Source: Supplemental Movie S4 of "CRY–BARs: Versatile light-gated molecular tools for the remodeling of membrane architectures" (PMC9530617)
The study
The authors fuse the I-BAR domain of the protein MTSS1 (a domain that binds the membrane lipid PIP2 and is linked to membrane curvature) to Cry2, a plant photoreceptor whose molecules cluster together under blue light. They test what these fusions do in living cells when blue light is switched on and off.

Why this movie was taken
To compare three versions of the tool side by side in HEK293T cells. Left: Cry2-mCh-IBAR (I-BAR at the C-terminal end). Middle: IBAR-Cry2-mCh (I-BAR at the N-terminal end). Right: IBAR-Cry2-mCh-WH2 (as in the middle, plus a C-terminal MTSS1 segment containing the actin-binding WH2 domain). The grey signal is mCherry, showing where each fusion protein is. Widefield fluorescence, one image every 30 s; the printed clock (h:m:s) runs from 00:00:00 to 00:45:30. Protocol: no blue light 0:00 to 5:00 min:s, a 50 ms blue pulse every 30 s from 5:30 to 16:00, then no blue light to the end. "DARK" is printed in the first and last frames. A scale bar is drawn in the left panel; its length is not stated for this movie.

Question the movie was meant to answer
Does blue light change where each fusion protein is or the shape of the cells, does anything change after the light goes off, and do the three versions differ?

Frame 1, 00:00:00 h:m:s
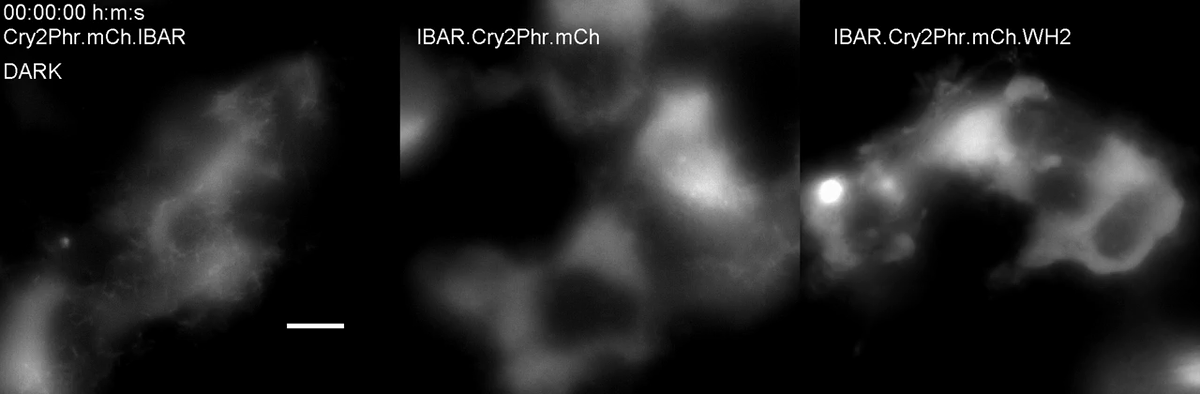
In these HEK293T cells, each fusion protein couples a membrane-binding domain to a light-driven clustering switch. In other work, I-BAR dimers bind PIP2 on the inner face of the plasma membrane through a convex surface that favours outward protrusions, and WH2 binds actin monomers. Cry2 oligomerizes within seconds of blue light and relaxes over minutes in the dark. Clustering should join many weak I-BAR contacts into avid binding, so the test is whether light drives the protein from cytosol to membrane, whether cells change shape, and whether I-BAR position or WH2 matters.

Now, in the dark, much of each fusion appears to be a cytosolic pool: mCherry fills the cell bodies and is low over the nuclei, most clearly in the IBAR-Cry2-mCh and WH2 cells. Cry2-mCh-IBAR also shows fine, thread-like texture toward the cell margins, probably some protein already on membrane folds or thin protrusions, though widefield blur prevents a firm assignment. The WH2 cells already bear short protrusions and rounded, bleb-like lobes, and one holds an intensely bright round body, perhaps an aggregate or a dying-cell fragment. These features precede illumination, so they are the baseline, and not light responses.

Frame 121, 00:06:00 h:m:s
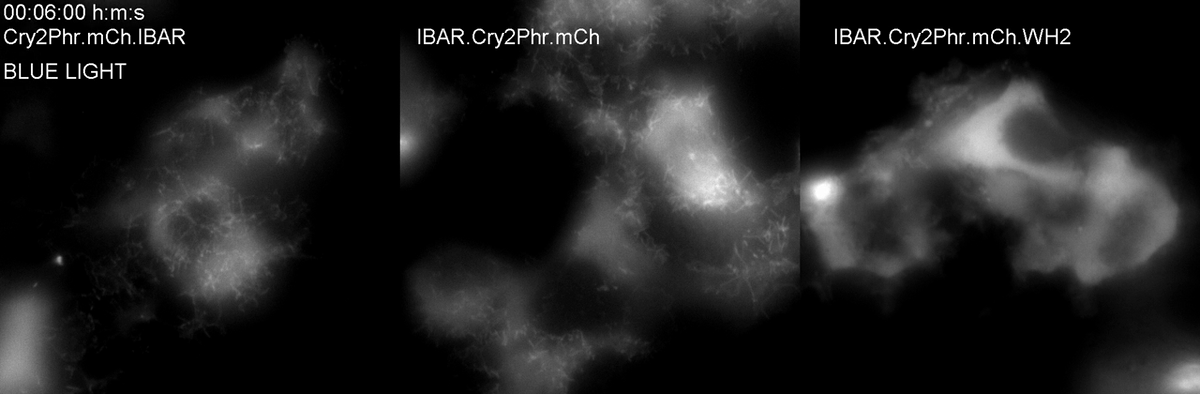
Blue light has switched IBAR-Cry2-mCh from a mainly cytosolic pool to fine, thread-like structures. Most of these cells stayed diffuse through 5:00, with faint threads only in the dim cell beside the brightest one. New threads first show at 5:30, and by 6:00 they cover margins and surfaces while cytosolic signal in several cells falls by about a fifth, more than the small brightness step all three fields share at light-on. Clustering probably gives many weak I-BAR–PIP2 contacts enough avidity to hold protein at the membrane. Whether the threads are new protrusions or existing folds newly coated is unclear; a focus shift could sharpen them but would not readily explain the abrupt timing.

Cry2-mCh-IBAR gains threads more gradually, beginning in darkness, and faster after light, which suggests dark membrane binding. The thick cytoplasm joining the central cell to its upper neighbour also thins; this begins by 4:00–5:00, before light, and is steepest at light-on.

The WH2 fusion remains mostly cytosolic and builds no network. Its cells were already remodelling in the dark: rounded lobes subsided, a tongue of cytoplasm extended beneath one nucleus, and the lower edges were ragged before illumination, so none of this can be attributed to light.

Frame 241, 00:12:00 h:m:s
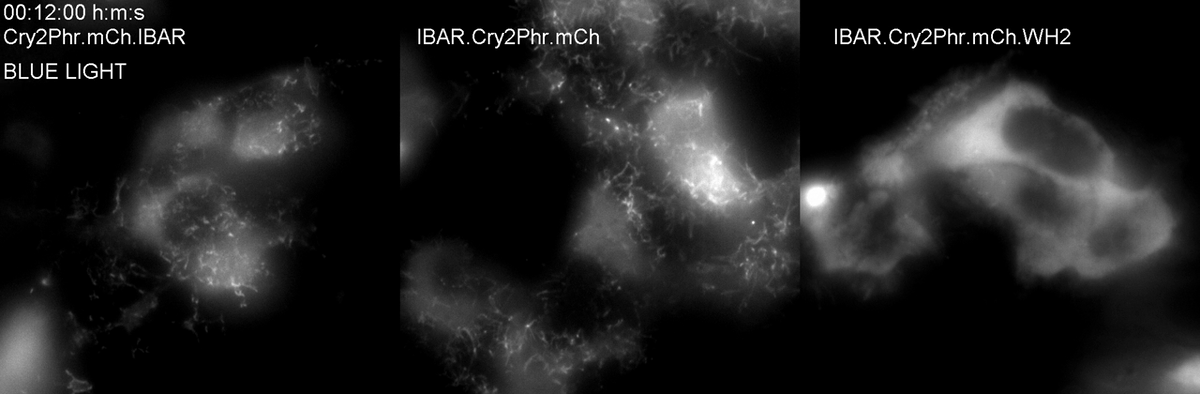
IBAR-Cry2-mCh passes through two stages under repeated pulses. Until about 8:00 the cells' threads brighten, lengthen and stay fairly straight, many projecting past the edge of the brightest cell. This favours growing membrane protrusions or tubules, although progressive coating of existing ones remains possible. From about 9:00 many threads shorten, bend and gather into curled, beaded tangles with bright puncta, most clearly at the thin margins. Continued Cry2 clustering probably pulls I-BAR-coated membrane together; the lost straightness might mean these threads lack a stiff actin core, which this label cannot show.

Cry2-mCh-IBAR also clusters, its fine network coarsening into short, bright segments and spots, and here the cells draw in too. The gap between the central cell and its upper neighbour darkens further until about 8:00 and stays open, and the faint membrane veil beside the central cell breaks into separate beaded strands. Clustering may be pulling protrusions and thin edges inward, although both changes had begun before light.

The WH2 fusion stays cytosolic and builds no comparable network while its cells keep remodelling: nuclei become more sharply outlined, perhaps through spreading or focus, and the ragged lower edges partly smooth despite continuing light.

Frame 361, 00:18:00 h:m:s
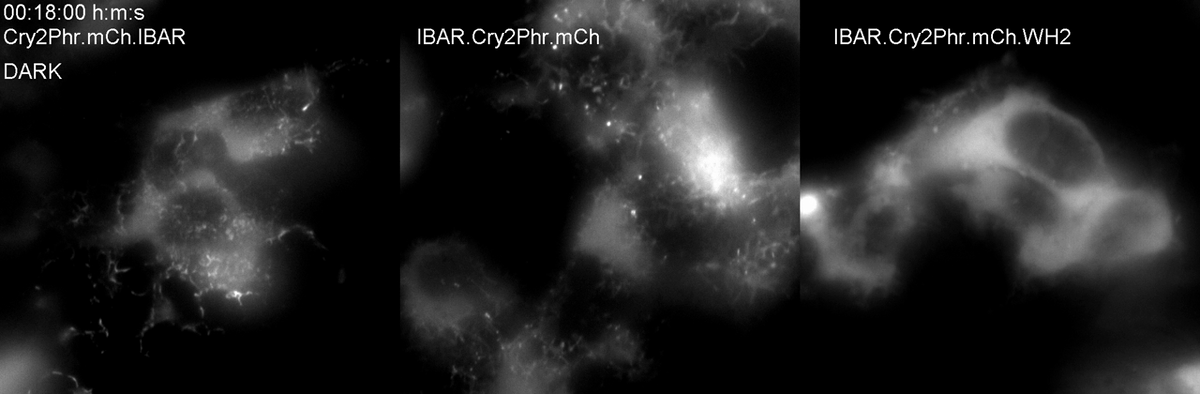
The IBAR-Cry2-mCh clusters begin to let go soon after the light stops. Until 16:00, under pulses, the threads keep breaking up into short beads and bright puncta. By 18:00 about a third of the thread contrast gained under light is lost, and the brightest cell refills with diffuse signal that hides most of its threads. Cry2 is probably reverting to smaller assemblies, losing avidity for PIP2 and returning protein to the cytosol; two minutes should allow only partial reversal, since another Cry2-clustering tool recovers with a time constant of about six minutes (PMC9763335).

Cry2-mCh-IBAR does not yet lose its clusters: curved, bright segments persist at the outer margins and look sharper at 18:00. This fits dark membrane binding, or slower release from already bundled membrane. Its cells do begin to relax, because cytoplasm starts to return to the gap between the central cell and its upper neighbour from about 16:00, after staying thin through the pulses.

The WH2 fusion shows no matching switch at light-off: it stays cytosolic while its cells gradually reshape, a rounded lobe beside the nucleus of the cell next to the bright round body standing out and then vanishing, so this motion appears independent of light.

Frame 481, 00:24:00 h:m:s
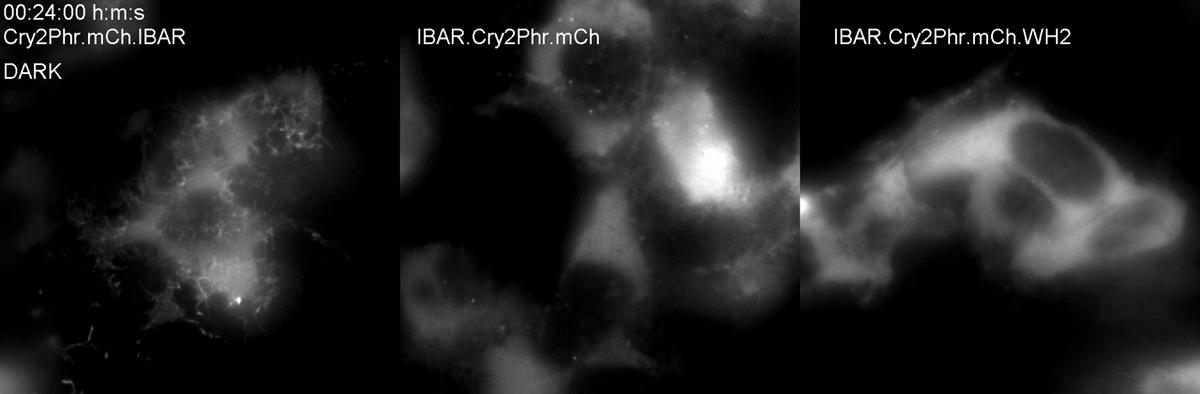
IBAR-Cry2-mCh has now largely returned to the cytosol, eight minutes after the last pulse. Its beads and puncta fade progressively from 18:00 to about 22:00, and by 24:00 smooth signal fills the cell bodies around clear nuclei, with only scattered spots and faint margin threads left. Cry2 assemblies are probably falling apart as the photoreceptor reverts, leaving I-BAR contacts too weak to hold. The diffuse pool stays bright as puncta vanish, so bleaching alone cannot explain the loss, though defocus may hide some remnants.

Cry2-mCh-IBAR reverses differently. Its coarse segments thin out and many outlying ones dim, but from about 20:00 fine, spiky threads reappear along the central cell's flanks, forming a fringe by 24:00. Over the same minutes cytoplasm refills the gap to the upper neighbour, to about its level before light. The cells thus appear to relax and extend again as clusters loosen, with protein still on membrane, which strengthens the case for dark binding. One bright spot persists.

The WH2 cells remain cytosolic. One draws its ragged lower cytoplasm into a smoother band around its nucleus, opening a dim gap beside it, continuing the light-independent reshaping.

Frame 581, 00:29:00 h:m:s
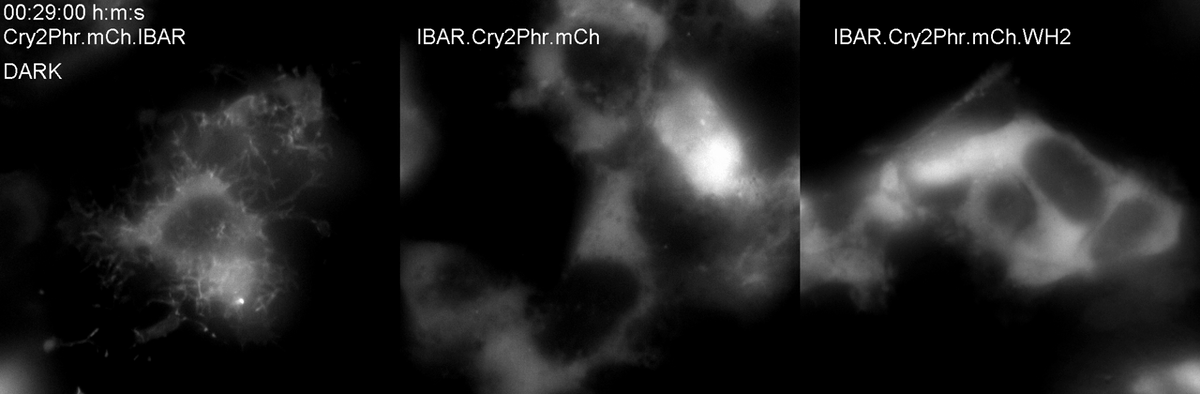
Cry2-mCh-IBAR keeps extending in the dark the fine network that was already returning by 24:00. From about 26:00 slender threads lengthen and radiate from the central cell and across the dim region beside its upper neighbour, whose own clumped segments become fewer. As Cry2 clusters loosen, I-BAR dimers probably stay on PIP2-rich membrane and support or decorate thin protrusions that clustering had bunched together. New growth cannot be told from recoating, and focus may sharpen the threads. The bright spot in the central cell's lower lobe has not reversed, so it may be an aggregate.

IBAR-Cry2-mCh goes the other way: its puncta grow sparser and the cytosolic pool smoother. Faint texture is left only beside the brightest cell, where threads were already visible before light, so these cells are close to their own dark state. One lower cell also changes shape, a band of cytoplasm closing around the side of its dark nucleus.

The WH2 fusion stays cytosolic and largely nucleus-excluded. Its cells keep moving without light: the largest nucleus narrows and tilts, its neighbour's outline rounds, and the cytoplasm below draws into a compact, angular lobe.

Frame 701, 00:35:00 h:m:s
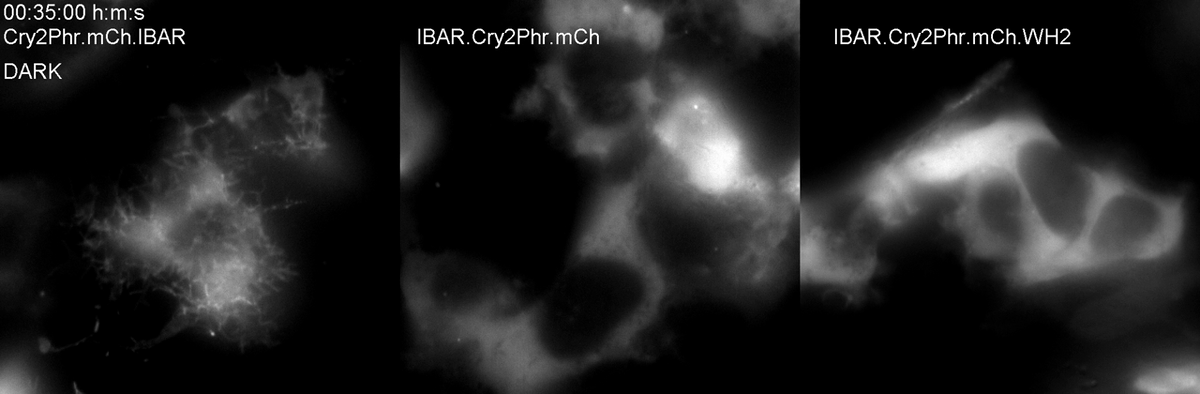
Nineteen minutes after the last pulse, Cry2-mCh-IBAR still holds its membrane network, which supports binding that does not need continuing light. The central cell's margin thickens into a dense fringe of short, spiky, branching threads, while several long threads reaching toward its upper neighbour shorten or disappear. I-BAR is probably remaining on folds or thin protrusions as the cell draws in and reshapes. From about 32:30 the nuclear shadow blurs and threads show over it, so a focal shift toward the cell surface may add to the density. The bright spot in the lower lobe fades between 32:00 and 33:00; it may have dispersed or left focus in the same shift.

IBAR-Cry2-mCh remains in its recovered cytosolic state: smooth signal surrounds clear nuclei, with isolated spots and faint texture beside the brightest cell. The lower cells go on reshaping as ragged margins draw in and the cytoplasmic band around the large dark nucleus becomes continuous.

The WH2 fusion also stays cytosolic. Its cells keep reshaping slowly: the small round nucleus narrows, a small ragged lobe emerges beside it from about 32:00, the largest nucleus narrows too, and the cytoplasm below flattens along its lower edge.

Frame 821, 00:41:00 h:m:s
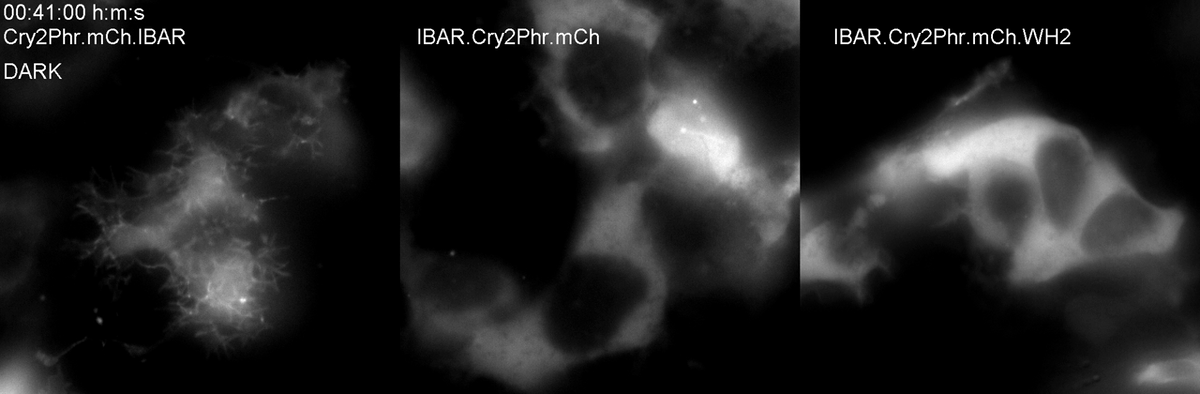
Twenty-five minutes after the last pulse, the three fusions still differ in where they sit, and most of the change is now in cell shape. Cry2-mCh-IBAR stays on membrane: the central cell's dense fringe opens into more distinct, branching spikes as its outline becomes more lobed, while its upper neighbour loses many bright, coarse segments. Protein probably remains on protrusions as the cell surface rearranges, although focus affects how separate they look. A bright spot stands out again in the lower lobe from about 38:00, so the earlier fading may have been loss of focus.

IBAR-Cry2-mCh remains cytosolic. A few puncta sharpen in the brightest cell, but no network returns. Its lower cells take on smoother, rounder outlines, the cytoplasm beside the large dark nucleus thickening, so these cells also reshape in the dark.

The WH2 fusion also stays cytosolic while its cells keep moving. The ragged lobe beside the small round nucleus sharpens to a point by 37:00, then thins to a wisp; the cytoplasm below stretches into a tongue around 38:00–39:00, then draws back. The largest nucleus shortens and turns upright as the cells repack, probably through ordinary actomyosin activity, which this label cannot show.

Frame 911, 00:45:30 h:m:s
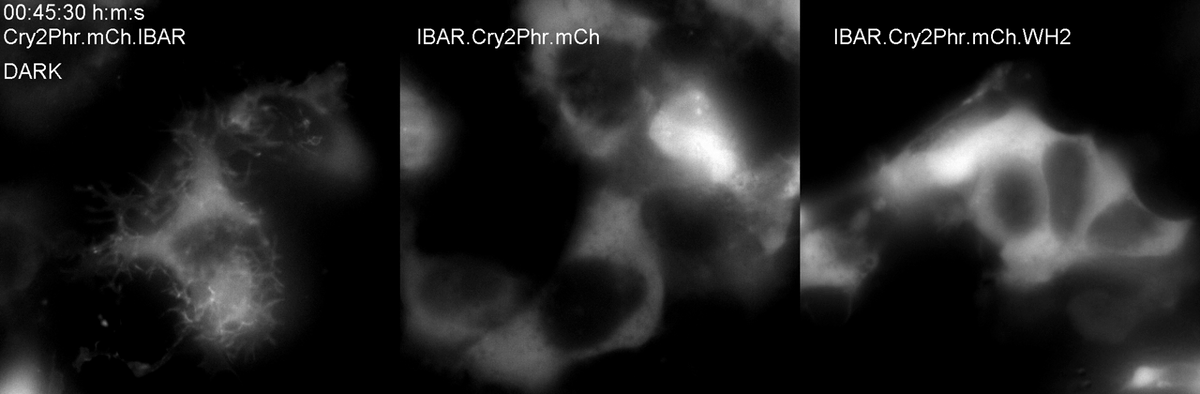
Nearly 30 minutes after the last pulse, the fusions keep their separate dark states while the cells go on reshaping. Cry2-mCh-IBAR still decorates branching spikes around the central cell, whose side arm narrows while its upper body draws into a taller peak, leaving a more star-shaped outline. Its nucleus, hazy earlier, is more clearly outlined above the lower lobe, probably a focus change. The lobe's bright spot gives way to short branched segments around 42:30, then dims, making a fixed aggregate less likely.

IBAR-Cry2-mCh stays cytosolic, and the brightest cell's last clear puncta fade by about 44:00, although defocus may contribute.

The WH2 cells draw their upper edge into a peak with a concave flank; the largest nucleus narrows, the right one flattens, and the cytoplasm below shortens, probably under cortical tension.

Overall, light drove reversible membrane recruitment most clearly in IBAR-Cry2-mCh. In Cry2-mCh-IBAR it coarsened an already membrane-associated pool while the cells drew apart, and both changes eased in the dark. The WH2 fusion showed no detectable light response. Perhaps WH2 binding to actin monomers holds it in the cytosol, but this movie cannot test that.

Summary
Blue light makes Cry2 cluster, which probably turns many weak I-BAR–PIP2 contacts into firm membrane binding. In darkness, IBAR-Cry2-mCh was mainly cytosolic, while Cry2-mCh-IBAR already showed fine threads. Within the first pulses (5:30–6:00 min:s), IBAR-Cry2-mCh moved onto threads at cell margins and surfaces. These lengthened until about 8:00, then from about 9:00 bent and broke into beaded tangles. Cry2-mCh-IBAR's network also coarsened into short, bright segments, while its central cell and upper neighbour drew apart.

After the last pulse at 16:00, IBAR-Cry2-mCh lost about half of its thread contrast by 18:30 and had largely returned to the cytosol by 24:00, consistent with Cry2 clusters dissolving. Cry2-mCh-IBAR instead stayed on membrane: its fine threads reappeared from about 20:00, lengthened after 26:00 and persisted as branching spikes to 45:30, and the gap between its cells refilled by 24:00. The WH2 fusion remained largely cytosolic throughout, while its cells lost their early lobes and repacked without following the light schedule.

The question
The movie answers partly. Localization is clearest: light recruits IBAR-Cry2-mCh to thread-like membrane structures (0:00 versus 12:00), and darkness largely reverses this (24:00 to 45:30). Cry2-mCh-IBAR is already partly membrane-associated; light coarsens it, and its clusters loosen afterwards, but a network persists. The WH2 fusion shows no detectable light response. So the versions differ, in both dark state and response.

Shape is less certain. Threads projecting past cell edges suggest light-induced protrusions, but coating of existing ones would look similar. The Cry2-mCh-IBAR cells draw apart around light-on and close up again in the dark, which suggests reversible retraction, but the thinning began shortly before light. The paper's companion movies of this fusion (S1B, S2) show protrusions labelled before light, clustering and drawing in under light, and spreading again afterwards, which supports that reading. WH2 cells reshape regardless of light. One field per version, focus drift and no unlit or independent membrane control limit the conclusions.

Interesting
1. Cry2-mCh-IBAR cells carry a spikier network at 35:00 and 45:30 than at 0:00. Clustering may leave lasting membrane changes, or the network may simply grow with time, since it was already gaining threads in the dark before light. Confidence is low, because focus changed. Confocal stacks of lit and never-lit cells would test it.

2. IBAR-Cry2-mCh threads go from straight to curled and beaded while pulses continue. Excess clustering may bundle or collapse membrane tubules, or they may lack stiff actin cores. In companion movie S5, clustered Cry2-mCh-IBAR overlaps actin-GFP as the protrusions collapse, so actin need not be absent there, but that is the other fusion. The change is clear; its cause is uncertain. Co-imaging a membrane dye and an actin marker, with fewer or weaker pulses, would separate these.

3. The brightest IBAR-Cry2-mCh cell keeps strong diffuse signal at 12:00, when dimmer neighbours show mostly threads. Abundant protein may saturate available PIP2 sites, although cell thickness and widefield haze could explain it. Confidence is low. Measuring the membrane fraction against expression by TIRF or confocal imaging, and repeating after PIP2 depletion, would test this.

